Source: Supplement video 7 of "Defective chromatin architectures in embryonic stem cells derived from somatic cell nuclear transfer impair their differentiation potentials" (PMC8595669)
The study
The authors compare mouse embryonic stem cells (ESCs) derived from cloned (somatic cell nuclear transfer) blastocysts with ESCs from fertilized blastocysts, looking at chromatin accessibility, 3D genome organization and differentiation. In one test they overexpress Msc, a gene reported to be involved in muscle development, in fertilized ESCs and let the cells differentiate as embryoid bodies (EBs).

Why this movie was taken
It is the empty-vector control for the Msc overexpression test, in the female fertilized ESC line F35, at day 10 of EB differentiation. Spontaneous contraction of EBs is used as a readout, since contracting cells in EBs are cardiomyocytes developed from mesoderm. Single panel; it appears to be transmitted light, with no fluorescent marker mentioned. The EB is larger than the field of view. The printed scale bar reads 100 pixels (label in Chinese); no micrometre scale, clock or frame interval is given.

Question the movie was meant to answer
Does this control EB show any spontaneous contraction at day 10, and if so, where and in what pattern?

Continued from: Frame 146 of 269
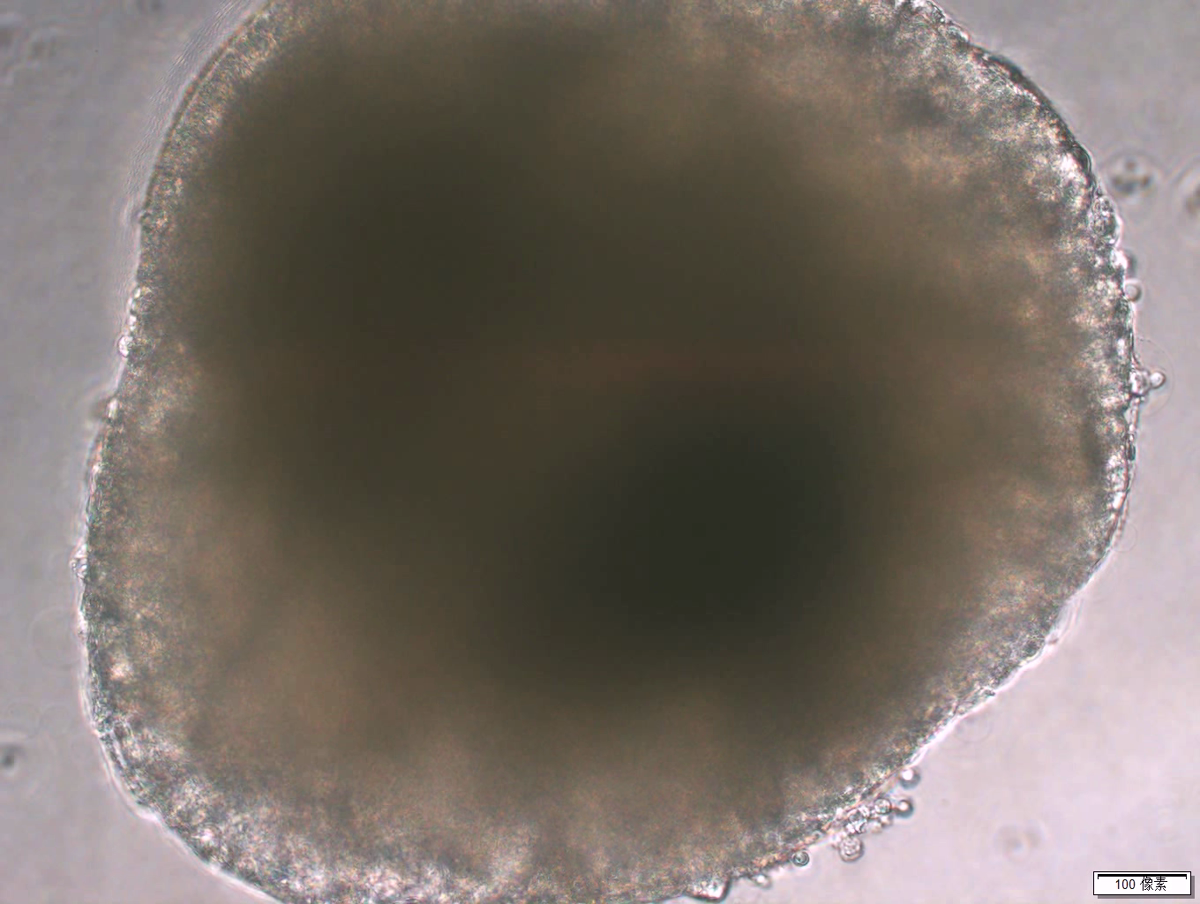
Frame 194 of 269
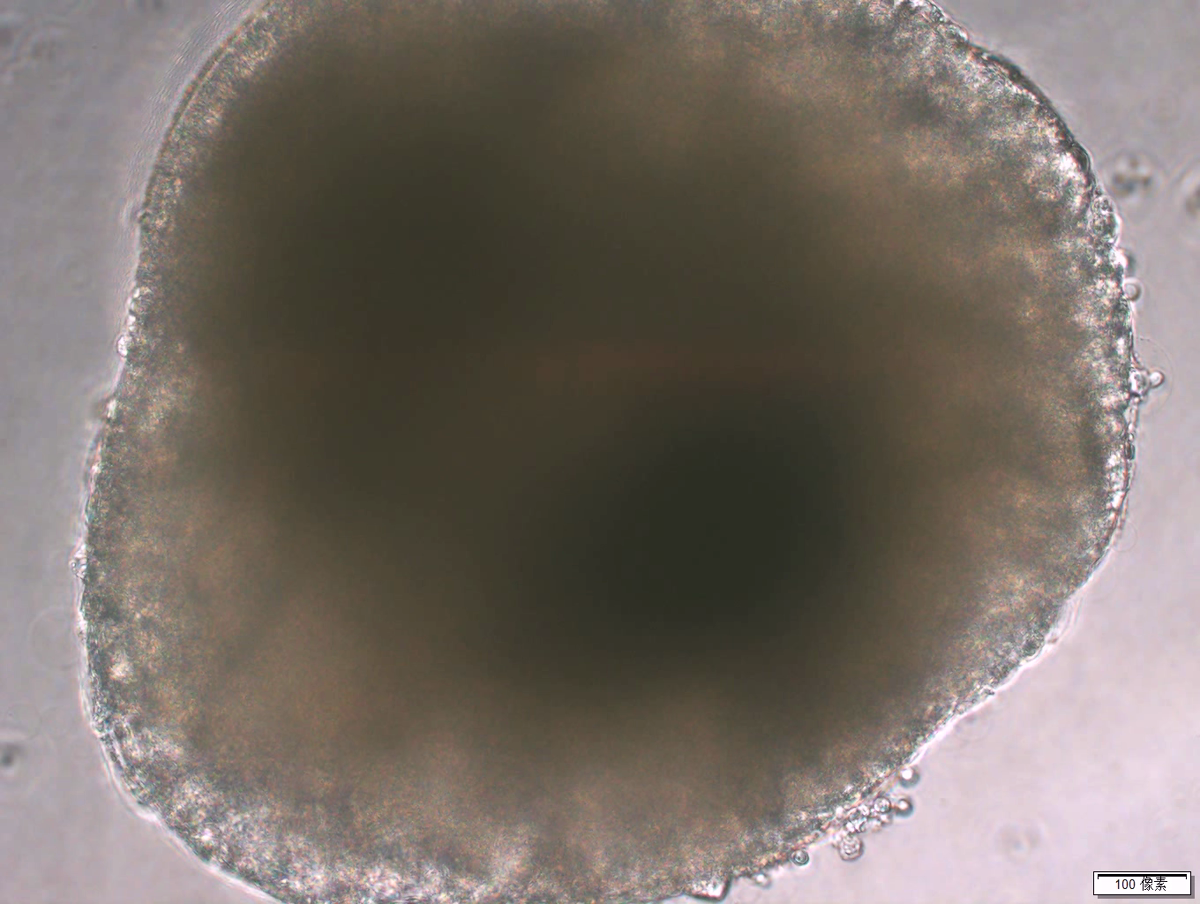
The presumed cardiomyocytes are still driving beats: five evenly spaced ones in this interval, the latest clear enough to time again. The rim with the protruding cell cluster draws inward within about two frames, and the granular tissue beneath the neighbouring shoulder shifts too. The rim then eases back over roughly the next three to six frames. That asymmetry again fits rapid calcium-triggered shortening, then slower relaxation as calcium is cleared and passive tissue recoils.

These beats displace the rim as far as the very first ones did, so the contraction is not failing, and the smaller movements seen before frame 146 are better explained by missing frames than by a weak spell.

The margin diagonally opposite the shoulder pulls in with each beat too, starting and peaking a fraction of a frame later, while the flank just below the cluster bulges slightly outward. Between beats, the embryoid body returns to almost the same outline and keeps its attached cells. The movement is therefore repeatable and reversible, with two opposed margins drawn toward each other, probably by contractile tissue lying between or beneath them. Shading changes in the opaque core show no traceable tissue movement.

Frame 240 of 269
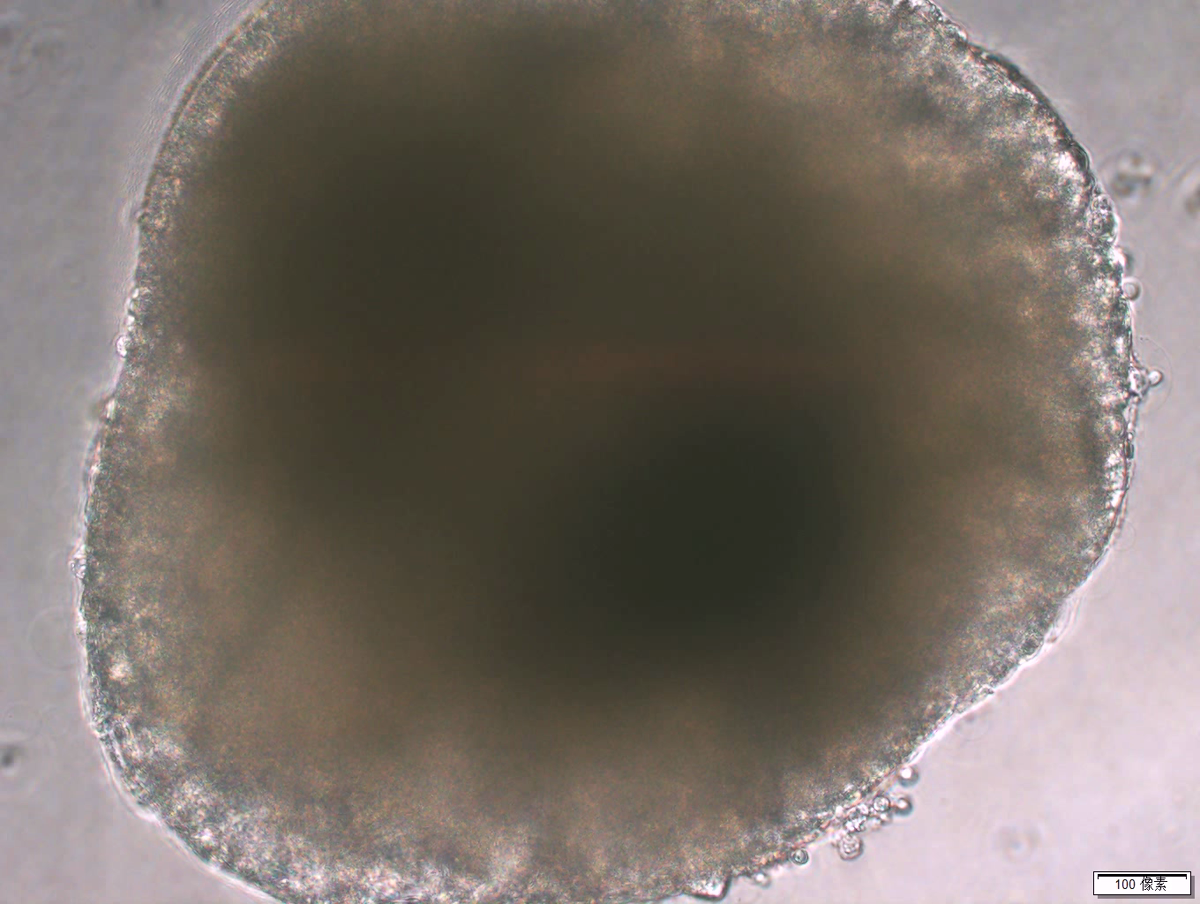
The embryoid body is still beating late in the recording, with five more evenly spaced contractions and no visible change in structure. In the latest cycle, the rim and its protruding cell cluster draw in over one or two frames, then return over roughly the next few. The inward shift matches that of the earliest beats to within about a tenth, so displacement has not declined, although displacement is not a direct measure of force. The margin diagonally opposite the shoulder keeps pulling in with each beat, by about as much as before. The attached cells and subsurface granular tissue nearly match those of about fifty frames ago, although the whole body has been creeping very slowly toward the side opposite the cluster.

Persistence without contracture suggests that the presumed cardiomyocytes are still making enough ATP to power myosin, SERCA and the sodium–potassium pump, which together sustain shortening, calcium clearance and excitability. This control therefore probably formed a stable cardiac domain, perhaps deep, that can pull on two sides of the body, without added Msc. One embryoid body cannot show how often that happens in F35, or whether Msc alters it.

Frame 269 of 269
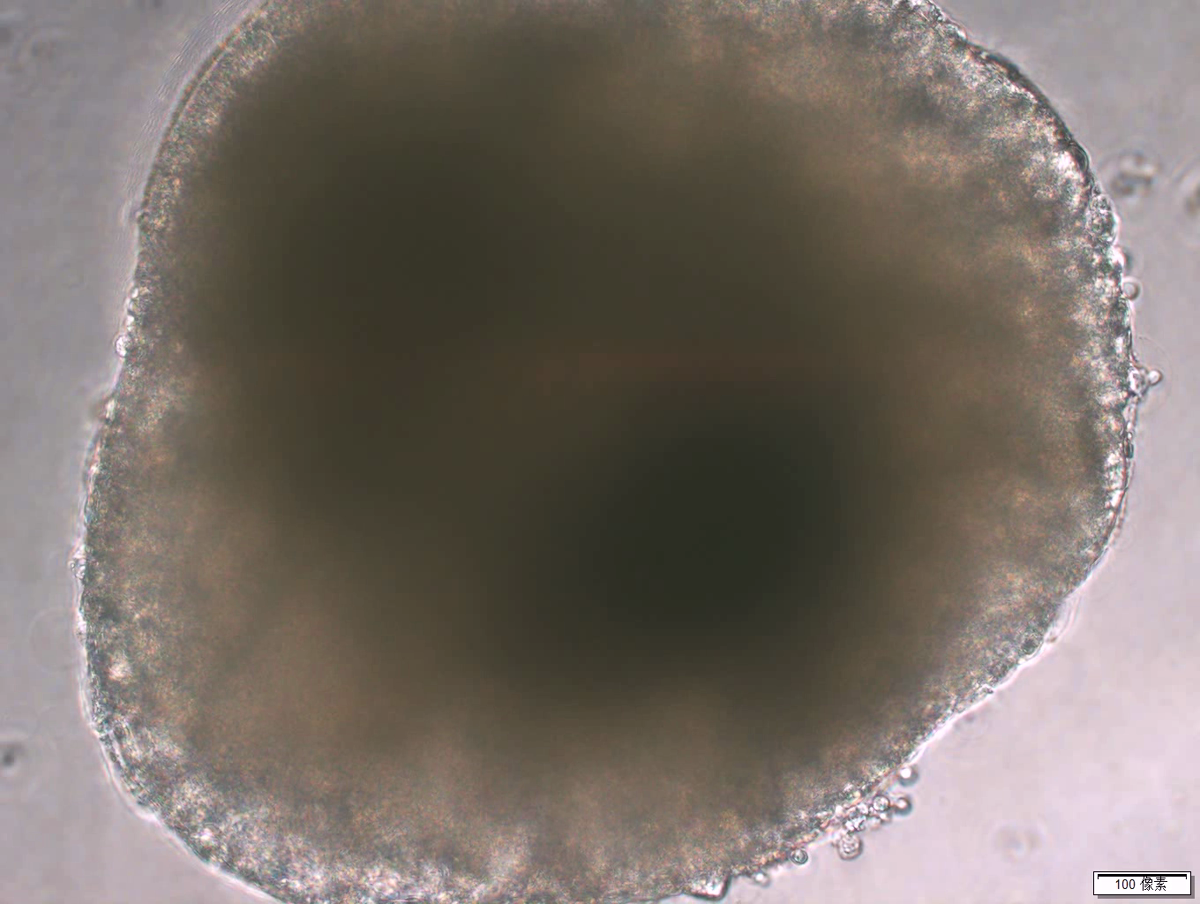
The embryoid body contracts three more times before the recording ends, at the same spacing as before, and is at rest in the final frame. In the last beat the rim and its protruding cell cluster draw in as far as in the first beats, the diagonally opposite margin pulls in with them, and both return within a few frames. That peak falls where the recording repeats a picture, so its rise cannot be timed, but its size is clear.

The attached cells and surface match those at frame 240. Across the whole recording the body has crept slowly toward the side opposite the cluster by about 0.5% of its width, which is comparable to one beat but is not reversed. Repeated, reversible pulling of two opposed margins supports spontaneous, rhythmic contraction in this day-10 vector control, most likely by cardiomyocytes, with passive tissue restoring the rim. Mesoderm can therefore probably reach beating muscle here without added Msc. Confirming cell identity would need a cardiac marker such as troponin T or calcium imaging, and any Msc effect needs matched embryoid bodies.

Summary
This day-10 vector-control embryoid body contracts rhythmically, probably through mesoderm-derived cardiomyocytes. In other cardiomyocytes, spontaneous depolarization releases calcium, myosin shortens the cell and gap junctions recruit its neighbours. Calcium removal and recoil then restore length. None of these steps is visible here.

The body is still until frame 4, contracts from frame 5 with its peak near frame 6, and recovers by about frame 10. This cycle recurs every 9–10 frames (mean about 9.5), 28 times in all, the last near frame 262. Pulling in takes 1–2 frames and recovery about 3–5. The flank with the protruding cell cluster and the adjoining shoulder move most, by about 0.4–0.6% of the body's visible width. The margin diagonally opposite is pulled in nearly as far, the flank directly across from the cluster moves about a quarter to a third as much, and the flank just below the cluster bulges slightly outward. Well-sampled beats keep the same size from start to end. Two beats near frames 130 and 140 look small, but there the recording repeats a picture and misses the peak. The body also creeps steadily away from the cluster flank, by about 0.5% of its width overall.

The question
Yes, this control contracts spontaneously, as a small, regular, reversible movement. Frames 5–10 show one full cycle, and the cycle repeats throughout. It is not confined to one flank: two diagonally opposed margins are drawn toward each other, and weaker motion reaches most of the visible rim.

The movie answers clearly that contraction occurs and is rhythmic. It answers only partly where, because the muscle may lie deep between the moving margins and the embryoid body extends beyond the field. It gives no rate per minute and no proof of cell identity. In the companion movies, the untransfected F35 body and the F40 vector body also beat, whereas the F35 and F40 bodies overexpressing Msc show no rhythmic movement (tracked displacement at most about 0.16 pixel, against several pixels here). That fits Msc suppressing beating, but each condition is one embryoid body in one movie.

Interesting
1. The margin diagonally opposite the shoulder starts and peaks about 0.4 of a frame later in beat after beat. Excitation might spread from a pacemaker nearer the shoulder, or passive tissue might transmit the pull slowly. The delay is repeatable, but it is shorter than one frame and line-by-line camera readout could mimic it. Faster imaging with a calcium indicator would test it.

2. Two opposed margins converge while the flank between them, below the cluster, bulges slightly outward. One contractile mass shortening along an axis, with tissue volume nearly conserved, could do this, as could two coupled patches. I am fairly sure of the motion, but not of its cause. Calcium mapping plus troponin T and connexin 43 staining in cleared tissue would separate these.

3. Attached cells on both sides creep the same way from early in the recording, while some loose background debris does not follow. Repeated pulling might nudge the embryoid body, but fluid flow or settling could too. The small shift is certain, its cause is not. Tracking before and after reversible myosin inhibition would test it.

